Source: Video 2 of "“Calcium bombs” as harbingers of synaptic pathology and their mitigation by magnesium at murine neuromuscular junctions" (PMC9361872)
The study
The authors inhibit acetylcholinesterase in isolated mouse nerve-muscle preparations with the organophosphorus compound omethoate, stimulate the nerve, and examine muscle contraction, calcium at motor endplates and the state of the synapses, including the effect of extracellular magnesium.

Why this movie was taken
It is part of the calcium imaging of endplates under low-frequency nerve stimulation. A flexor digitorum brevis muscle was loaded with Fluo-4 (brighter when calcium rises) and incubated in 150 µM omethoate and 2 µM µ-conotoxin GIIIB, which blocks muscle sodium channels and so muscle action potentials. The nerve received a train of four stimuli at 2 Hz. The single panel is not a direct image but a 3D surface plot of a region around one neuromuscular junction: base 34.7 by 21.2 µm, height is fluorescence in grey levels (axis 0 to 65535), and colour appears to follow height, from dark blue through purple to orange and yellow. The related figure's images were captured at 100 frames per second; no clock is printed, and the time of stimulation is not marked.

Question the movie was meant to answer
Does Fluo-4 fluorescence at the junction change during the stimulus train, and if so, when and by how much?

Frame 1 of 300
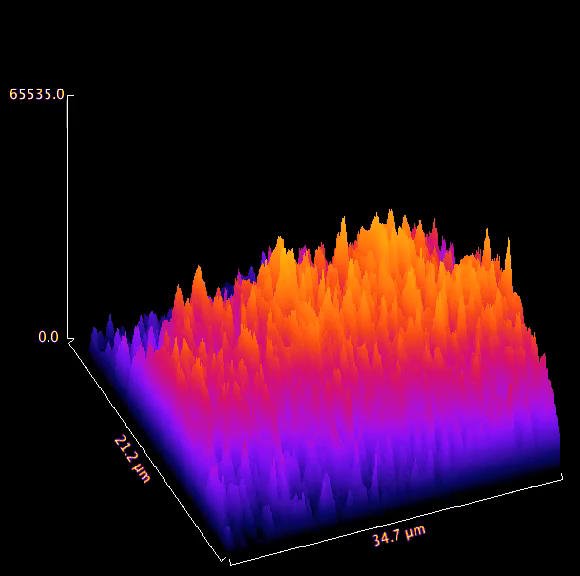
The neuromuscular junction is a motor nerve terminal lying over a specialised patch of muscle fibre, the endplate. Normally a nerve impulse releases acetylcholine, which opens nicotinic receptors on the endplate. Sodium and some calcium enter, the endplate depolarises, and muscle sodium channels fire the action potential that drives contraction. Acetylcholinesterase in the cleft ends each signal within milliseconds. Here omethoate inhibits that enzyme, so transmitter should linger and reopen receptors, while µ-conotoxin GIIIB blocks the muscle sodium channels. The nerve can still fire, but the fibre should not spike. In the same muscle with another acetylcholinesterase inhibitor, local endplate contraction survives this conotoxin, whereas conotoxin without an inhibitor leaves no visible endplate calcium signal (PMC9826304). A Fluo-4 rise would therefore point to calcium raised by prolonged synaptic transmission, through receptors or stores they recruit. Four stimuli at 2 Hz will test whether each release event raises calcium and whether the rises add up.

The junctional region already gives a broad, uneven Fluo-4 signal, highest across its middle and far side and falling toward the edges, with room to rise on the scale. This is probably the resting baseline, though stimulus timing is unmarked. The height also reflects dye loading and fibre thickness, so it cannot by itself show that omethoate has raised resting calcium. The fine spikes are probably largely noise from fast imaging.

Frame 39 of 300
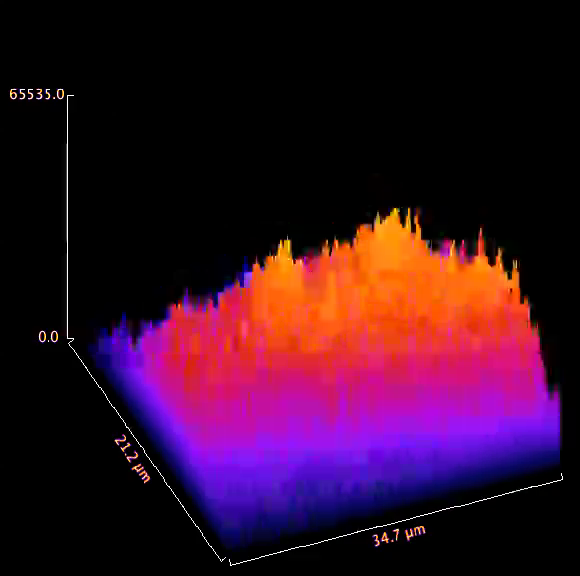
The junction holds its calcium steady over this interval. The broad Fluo-4 hump keeps its height and shape, with the same high middle and far side, and no rise stands above the frame-to-frame flicker. The individual spikes come and go without recurring in one place, which supports reading them as noise rather than local calcium release; the loss of fine relief after the first frame is video compression, not a calcium fall.

If each movie frame is one 10 ms acquisition, only about 0.4 s has passed, less than the 0.5 s between stimuli at 2 Hz. The simplest reading is that the nerve has not yet been stimulated. A stimulus whose calcium response was too small to see cannot be excluded. Omethoate alone is therefore not producing any visible calcium build-up on this timescale: spontaneous single-vesicle release probably continues, but pumps and buffers can balance any small entry. This stretch gives a usable baseline for judging later rises.

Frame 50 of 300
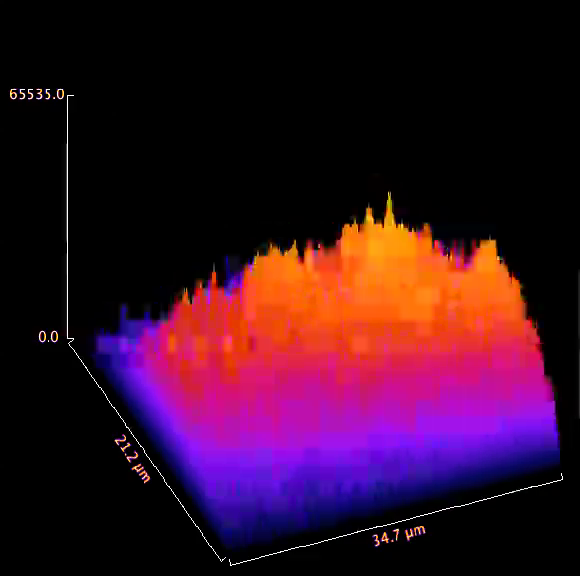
The junction is still holding its calcium near baseline. The main hump and its shoulders keep their overall height. The flanks look slightly fuller by the end, but this is no larger than the flicker between neighbouring frames. The tall point on the summit is a narrow, isolated spike, whereas transmitter released across the whole terminal would be expected to raise Fluo-4 over a broader patch of endplate.

If frames are 10 ms apart, the quiet record now spans about 0.5 s, a full interval at 2 Hz. Had the train been running from the start, at least one stimulus should have fallen within it, so the nerve is probably still unstimulated, although a response below the noise remains possible. The four stimuli would span only 1.5 s, so the whole train could still fit in the remaining 2.5 s. Any slight filling of the flanks becomes meaningful only if it grows and persists.

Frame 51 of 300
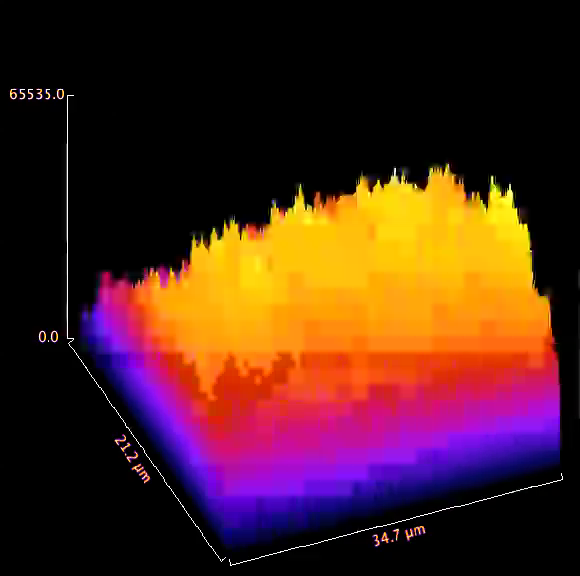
The junction has now made its first clear response: Fluo-4 rises abruptly across almost the whole region, in the summit, the shoulders and the previously low flank. The crest climbs by very roughly a fifth of the full scale between consecutive frames, far beyond earlier flicker, so the quiet stretch was a true baseline.

Such a sudden, widespread rise suggests a nerve impulse releasing many vesicles together, about 0.5 s in if frames are 10 ms apart. With omethoate probably prolonging acetylcholine action, calcium would enter through nicotinic receptors. Because conotoxin should prevent a muscle spike, any wider contribution probably comes from endplate depolarisation triggering store release, although incomplete block could also contribute. The plot cannot separate these sources, or exclude calcium in the terminal if it took up dye. Movement or a light change is also possible; a gradual decay and repeats every 50 frames or so would favour stimulus-evoked calcium.

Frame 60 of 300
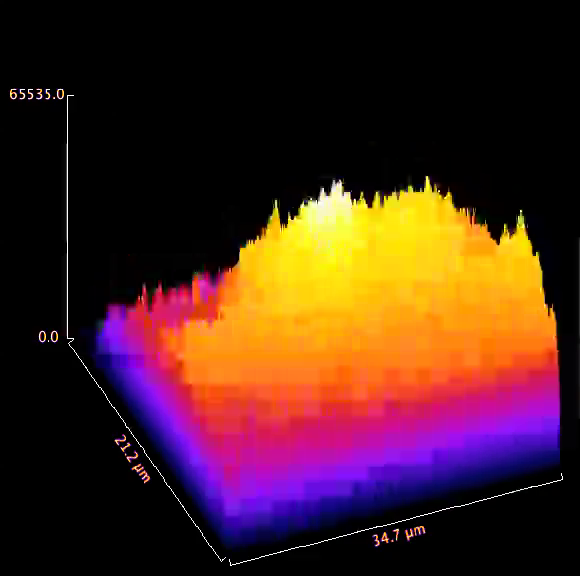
The junction and surrounding fibre reach their calcium peak, contract slightly, and start to clear, first at the edges. Fluo-4 on the outer flank tops out about 10 ms after onset and elsewhere within 20–50 ms, if frames are 10 ms apart. By 90 ms the outer flank has lost about two thirds of its rise, while a patch of the central summit stays near its maximum. In the same few frames after onset the patch is displaced by about 3 µm and stays there, as expected of a brief local contraction.

That fast rise and slower fall favours a calcium transient over a step in illumination. The flanks may recover first because SERCA pumps and buffers remove calcium released more widely by endplate depolarisation. The central patch may be the endplate itself, or its most active part, where dense nicotinic receptors and lingering acetylcholine keep calcium high. Heavier dye loading could give the same picture, and the patch already lies close to the top of the scale, so its true peak and early decline may be hidden. The contraction could be driven by endplate calcium or by incomplete sodium-channel block.

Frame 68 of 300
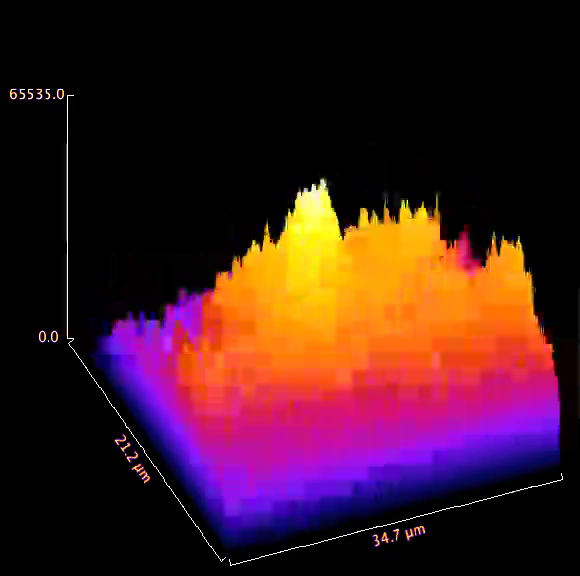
The fibre is clearing calcium unevenly and beginning to relax, so that a focal hot spot now stands out from the fading broad response. The shoulder beside the summit sinks gradually, the outer flank is almost back to its resting level, and a dip deepens within the far shoulder. A patch about 7 µm wide stays close to its peak, about 170 ms after onset if frames are 10 ms apart. From about 120 ms the patch also slides back by roughly 1–1.5 µm, which probably marks the local contraction relaxing.

The contrast suggests two components. The broad one is probably calcium that buffers and SERCA remove once general depolarisation fades. The patch may be the endplate, where uncleared acetylcholine keeps reopening receptors, or where local stores such as IP3-sensitive ones prolong release. Heavier dye loading alone explains it less well, since that patch should then fall in proportion with its neighbours. That argument is limited, however, because dye or display near the top of its range would flatten the early fall. No second rise has appeared, consistent with a single stimulus so far.

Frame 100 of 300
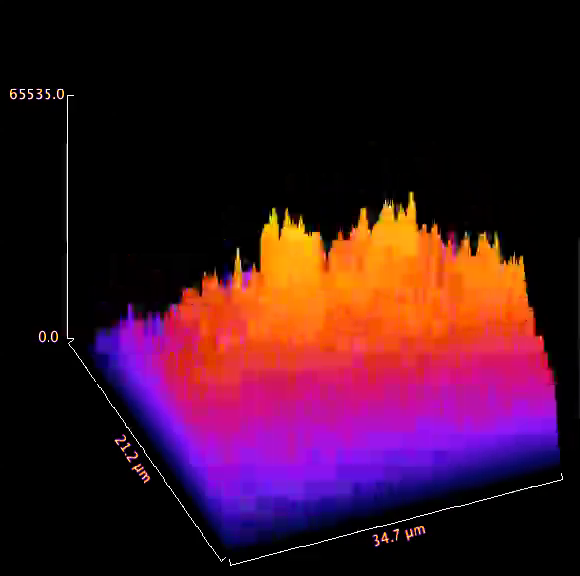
The fibre has recovered from the first response almost everywhere except the focal hot spot, which is only about half emptied. The patch falls gradually, losing roughly a sixth to a fifth of full scale by about 0.5 s after onset if frames are 10 ms apart, yet it still stands about a sixth of full scale above its level before the stimulus. The dip beside it and the far hump are back at or near rest, so the calcium remaining here is confined to the patch.

The patch therefore clears far more slowly than the fibre around it, and some calcium from the first stimulus is still there when the next is due. Lingering acetylcholine, local store release, or slow removal by SERCA pumps and buffers could each prolong the signal; slow dye unbinding alone should affect the neighbours too. The patch and its surroundings finish sliding back by about 250 ms, consistent with a small contraction relaxing. Because the patch keeps its calcium after that movement ends, its slow emptying is not a movement effect. No second rise has appeared; at 2 Hz it would be due about now.

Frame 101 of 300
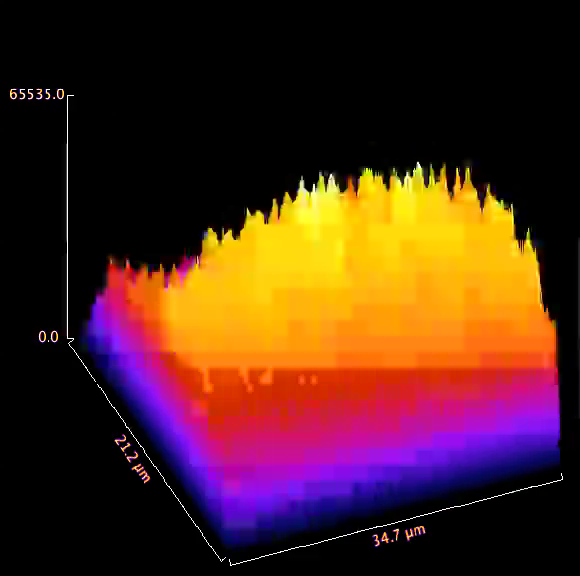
The junction responds to a second nerve impulse, and this time calcium rises almost everywhere at once. Between consecutive frames, Fluo-4 jumps by roughly a quarter of full scale on the outer flanks and far shoulder, fills the dip beside the former hot spot, and merges the separate peaks into one dome. The onset comes 50 frames after the first, matching 2 Hz at 10 ms per frame. That repeat strongly supports stimulus-evoked calcium over a chance light change, and confirms that the train began near frame 51.

The terminal evidently still releases enough transmitter, and the endplate still has enough responsive receptors, for a large second response, so 0.5 s of probably prolonged acetylcholine exposure has not silenced transmission. The former hot spot rises less than its surroundings, perhaps because its dye is nearer saturation or it had recovered less. Stimulus-locked fibre movement would also repeat at 2 Hz and could reshape the surface. Whether responses add up depends on the coming peak and decay.

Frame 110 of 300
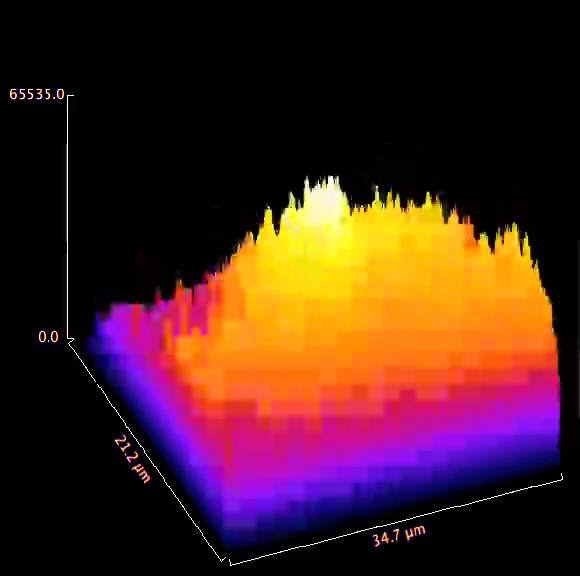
The junction repeats the two-part calcium response of the first stimulus. Fluo-4 rises a little further and peaks about 20–30 ms after onset, if frames are 10 ms apart. The broad signal then falls, and by 90 ms the outer flanks have sunk and the dip in the far shoulder has begun to reopen. The former hot spot reaches its maximum by about 20 ms, as promptly as its surroundings, then stays there while they drop, so it again becomes the summit.

This repeat in the same place suggests a fixed feature, probably the endplate or its most receptor-rich part, rather than chance release. The hot spot's small jump is best explained by its start: it had emptied only halfway and is now close to the top of the scale, so its true peak may be hidden. Lingering acetylcholine could keep calcium entering there while SERCA and buffers clear the wider rise. The patch is again displaced by about 2.5 µm within 40 ms of onset, so a small contraction accompanies this stimulus as it did the first. The quick decline argues against a lasting build-up across the wider fibre, but not within the patch.

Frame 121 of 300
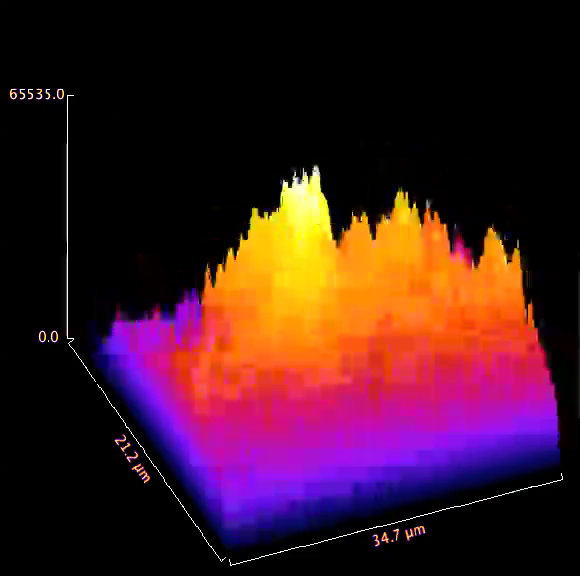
The fibre is again clearing its broad calcium rise while the focal hot spot holds, repeating the sequence after the first stimulus. By about 200 ms after onset, if frames are 10 ms apart, Fluo-4 has returned almost to rest on the outer flank and sunk on the near side. The dip between the hot spot and its neighbouring shoulder has deepened by roughly a sixth of full scale, leaving the summit, still close to the top of the scale, as a separate column. SERCA and buffers are probably winning across most of the fibre, while lingering acetylcholine or local store release may sustain calcium at the patch.

From about 120 ms, the hot spot slides back by roughly 1.5 µm, and the tissue beside it moves a similar way. Movement that jumps at each stimulus and reverses late in each response suggests the fibre is relaxing after a small contraction, driven by endplate calcium or incomplete sodium-channel block, rather than drifting. Because movement also shifts the surface, part of the local deepening may not be calcium removal.

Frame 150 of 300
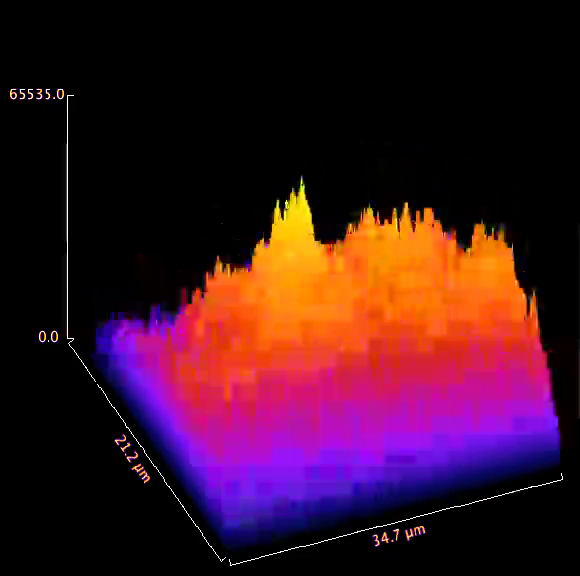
The fibre completes its second recovery, but the focal hot spot keeps more calcium than it did before this stimulus. The patch stays near the top of the scale until about 250 ms after onset, if frames are 10 ms apart. It then sinks and narrows, losing roughly a seventh of full scale by 490 ms. The far hump and the dip beside the patch are close to rest. The patch now rests about a twentieth of full scale higher than before the second stimulus, and about a fifth higher than before the train.

Calcium is therefore building up stepwise in the patch while the surrounding fibre returns to baseline each time. Even with acetylcholinesterase blocked, endplate potentials are prolonged only severalfold (about threefold with donepezil in this muscle, PMC9826304). A signal lasting hundreds of milliseconds therefore favours local store release or slow calcium removal over receptor entry alone, weakening my emphasis on lingering acetylcholine. The fibre has finished relaxing well before the patch empties, so movement does not explain this residue. A third response is due next.

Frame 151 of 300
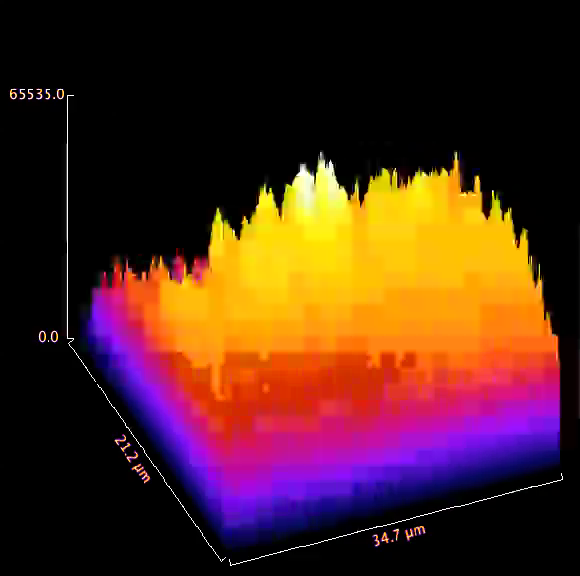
The junction answers a third nerve impulse on schedule, 50 frames after the second, so the endplate calcium response is following the 2 Hz train one-for-one. In a single frame, Fluo-4 rises by roughly a quarter of full scale on the outer flank, by about a fifth on the near shoulder and far side, and by about a sixth on the far hump. It fills the far dip, restoring the broad dome. The former hot spot rises least, because it starts from a raised level and soon meets the top of the scale.

The jump is broadly similar to the second, so neither vesicle depletion nor receptor desensitisation has visibly weakened the response. In other nerve-muscle preparations, transmitter release can run down modestly at such rates, and a small decline could be hidden here by noise or dye nonlinearity.

The summit has also jumped about 1–2 µm toward the dip beside the old patch. The same abrupt displacement followed the first two stimuli, so a local contraction is the likelier cause, with calcium filling the dip adding to it. Endplate contraction under this conotoxin is known when acetylcholinesterase is inhibited (PMC9826304), although some unblocked sodium channels could also contribute. The coming decay will show how much more calcium the patch retains.

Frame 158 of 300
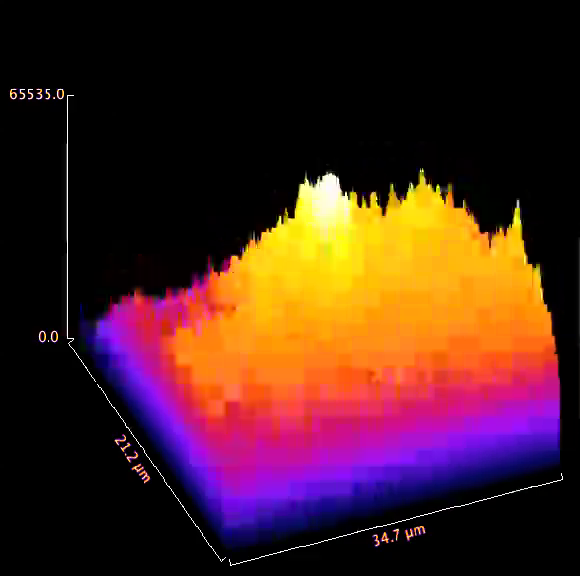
The junction has peaked a third time and the fibre is already clearing calcium from its margins. Fluo-4 on the margins tops out within about 10–20 ms of onset, if frames are 10 ms apart. By 70 ms the outer flank has lost roughly a sixth of full scale and the far shoulder about a tenth, while the summit has fallen only slightly. The near flank's apparent one-frame lag at onset has straight edges and is probably compression, not a spreading calcium wave.

The rapid loss at the margins suggests calcium leaving a brief, depolarisation-driven rise. In fast-twitch muscle such as this, parvalbumin and SERCA probably share that work, while local release or slower removal sustains the summit. The summit hardly shifts as the flank falls, so sideways fibre movement alone explains the narrowing poorly, though local distortion remains possible. Away from the patch, the peak shows no growth over the second, so the broad responses repeat rather than add up. The patch sits at the top of the scale and cannot be compared this way.

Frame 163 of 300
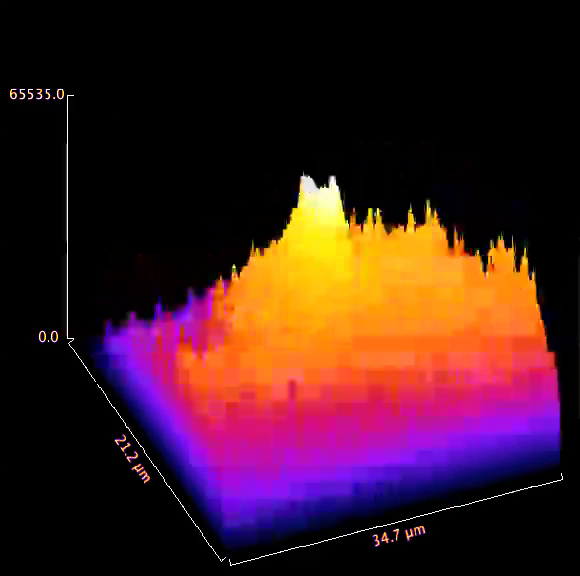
The fibre is clearing its third broad calcium rise, and the persistent patch is again being left behind. Between about 70 and 120 ms after onset, if frames are 10 ms apart, Fluo-4 on the far hump and in the trough beside the patch falls by roughly a tenth of full scale, with the edges sinking too. The patch barely changes, still near the top of the scale, so it now stands out as a steep column about 6–7 µm wide. It also starts to slide back, by about half a micrometre, as the small contraction begins to relax.

Calcium should spread a few micrometres within roughly 100 ms, so a steep-sided patch suggests continued local supply, slow removal or a diffusion barrier. The simplest identity is the endplate itself, since long-lasting Fluo-4 signals confined to the endplate are reported when acetylcholinesterase is inhibited in this muscle (PMC9826304). I have neglected one other candidate: a subsynaptic muscle nucleus, which in other cells loses calcium slowly because the nucleoplasm lacks pumps. The patch's prompt rise at each stimulus fits a nucleus less well, and this plot cannot identify the structure.

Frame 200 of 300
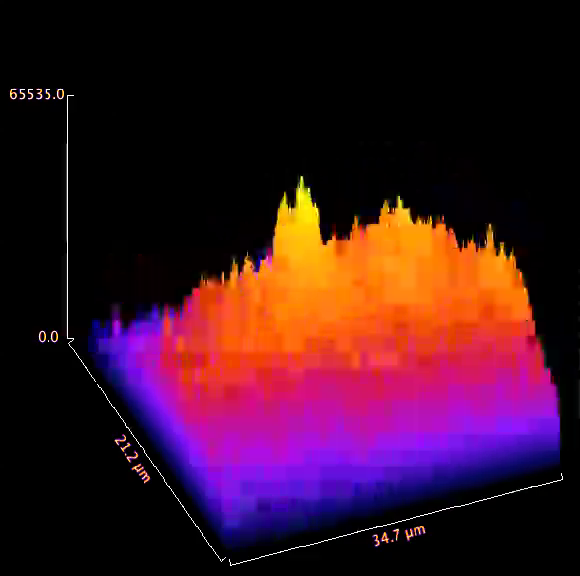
The fibre completes its third recovery with its compartments out of step: the wider cytosol clears, the fibre settles, and only then does the persistent patch begin to empty. The trough beside the patch loses most of its Fluo-4 rise by about 200 ms after onset, if frames are 10 ms apart, while the patch stays near the top of the scale until roughly 250 ms. It then loses about a tenth of full scale by 490 ms.

The patch slides back by about 1 µm between 120 and 240 ms, completing a return of about 2 µm since the peak, then stops. Its later fall is therefore mainly calcium loss, not movement. Because the slide recurs late in each response after a jump at onset, slow drift is unlikely; a small stimulus-locked contraction is probably relaxing as SERCA and parvalbumin lower cytosolic calcium.

The patch enters the fourth stimulus slightly above its level before the third and nearly a quarter of full scale above rest, while the surrounding fibre is back at baseline. The residue is growing by smaller steps, as if calcium removal from the patch is approaching balance with what each stimulus adds. Prolonged local release and slow removal both remain possible.

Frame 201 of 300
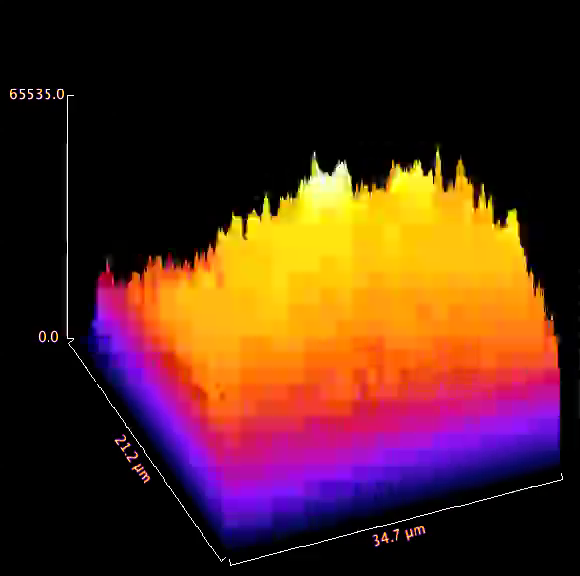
The junction answers the fourth nerve impulse on schedule, 50 frames after the third, so each stimulus in the 2 Hz train has evoked a calcium rise. In one frame, Fluo-4 climbs by roughly a quarter of full scale on the outer flank and near shoulder, by about a fifth on the far hump, and by only about a tenth at the summit. Neither transmitter release nor receptor responsiveness shows obvious run-down in this first jump, although a modest loss could be hidden by noise or dye nonlinearity.

The patch jumps again by about 1–2 µm, and the far hump seems to shift slightly the same way, as at the earlier stimuli. That supports an abrupt local contraction, driven by endplate calcium or by incomplete sodium-channel block; either could distort local rises. The two parts of the response differ in their history. The broad signal started from the same level before each stimulus and simply repeats. The patch started each time from a higher level, most of the increase coming after the first two stimuli, so calcium has accumulated there. Its small jump reflects that raised start and the nearby top of the scale, not a weaker synapse.

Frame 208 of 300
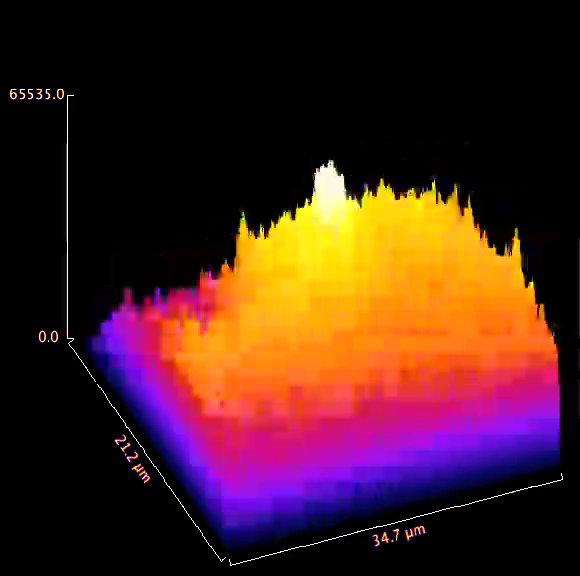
The junction has passed its fourth calcium peak and is already clearing calcium from its outer margin. Fluo-4 is highest within about 20 ms of onset, if frames are 10 ms apart, with the outer flank filling slightly before it retreats. By 70 ms that flank has lost roughly a sixth of full scale and the far hump about a tenth, while the persistent patch stays near its peak and narrows into a column. The flank's far edge sinks before its nearer part, so clearance is uneven even within this margin, perhaps because calcium entry or release there is weaker or the fibre is thinner.

The patch stays almost in place throughout, so this early loss is mainly calcium removal by parvalbumin and SERCA rather than fibre relaxation, which came later in earlier responses. The timing repeats the third response, with no sign that four stimuli have slowed clearance. With the train complete, the remaining record should show whether calcium returns to rest without another rise.

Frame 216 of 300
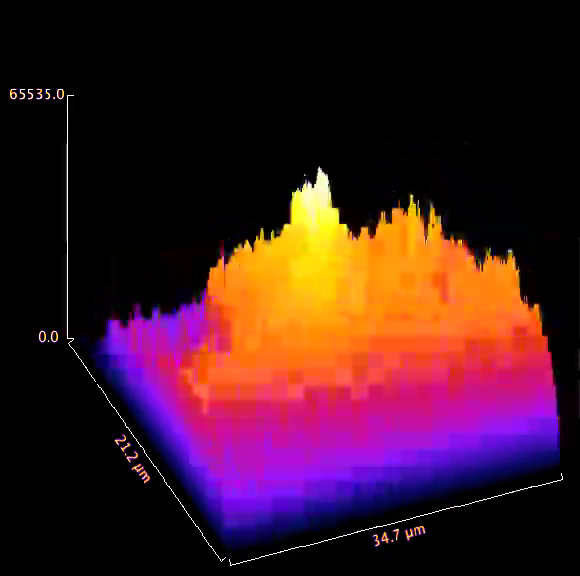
The fibre is clearing calcium and then relaxing, and the fourth response shows how far the two overlap. Between about 70 and 110 ms after onset, if frames are 10 ms apart, Fluo-4 beside the persistent patch falls by roughly an eighth of full scale. The outer flank and far hump sink by about a tenth, while the patch loses much less and stands out as a column. The patch slides back by about 1.2 µm between about 80 and 150 ms.

The outer flank had already lost half its rise before the slide began, so its fall reflects calcium removal, probably by parvalbumin and SERCA. The dip beside the patch opens during the slide, so movement may add to it. In skeletal muscle generally, force outlasts the calcium transient because calcium leaves troponin and cross-bridges detach with a delay, so this lag fits a small contraction relaxing. The patch relaxes in position while its own Fluo-4 signal stays high, so its calcium probably lies largely outside the myofibrils that produced the movement, as expected of the sarcoplasm just beneath the synapse, local stores or a subsynaptic nucleus. Clearance of the broad signal shows no slowing by the fourth stimulus.

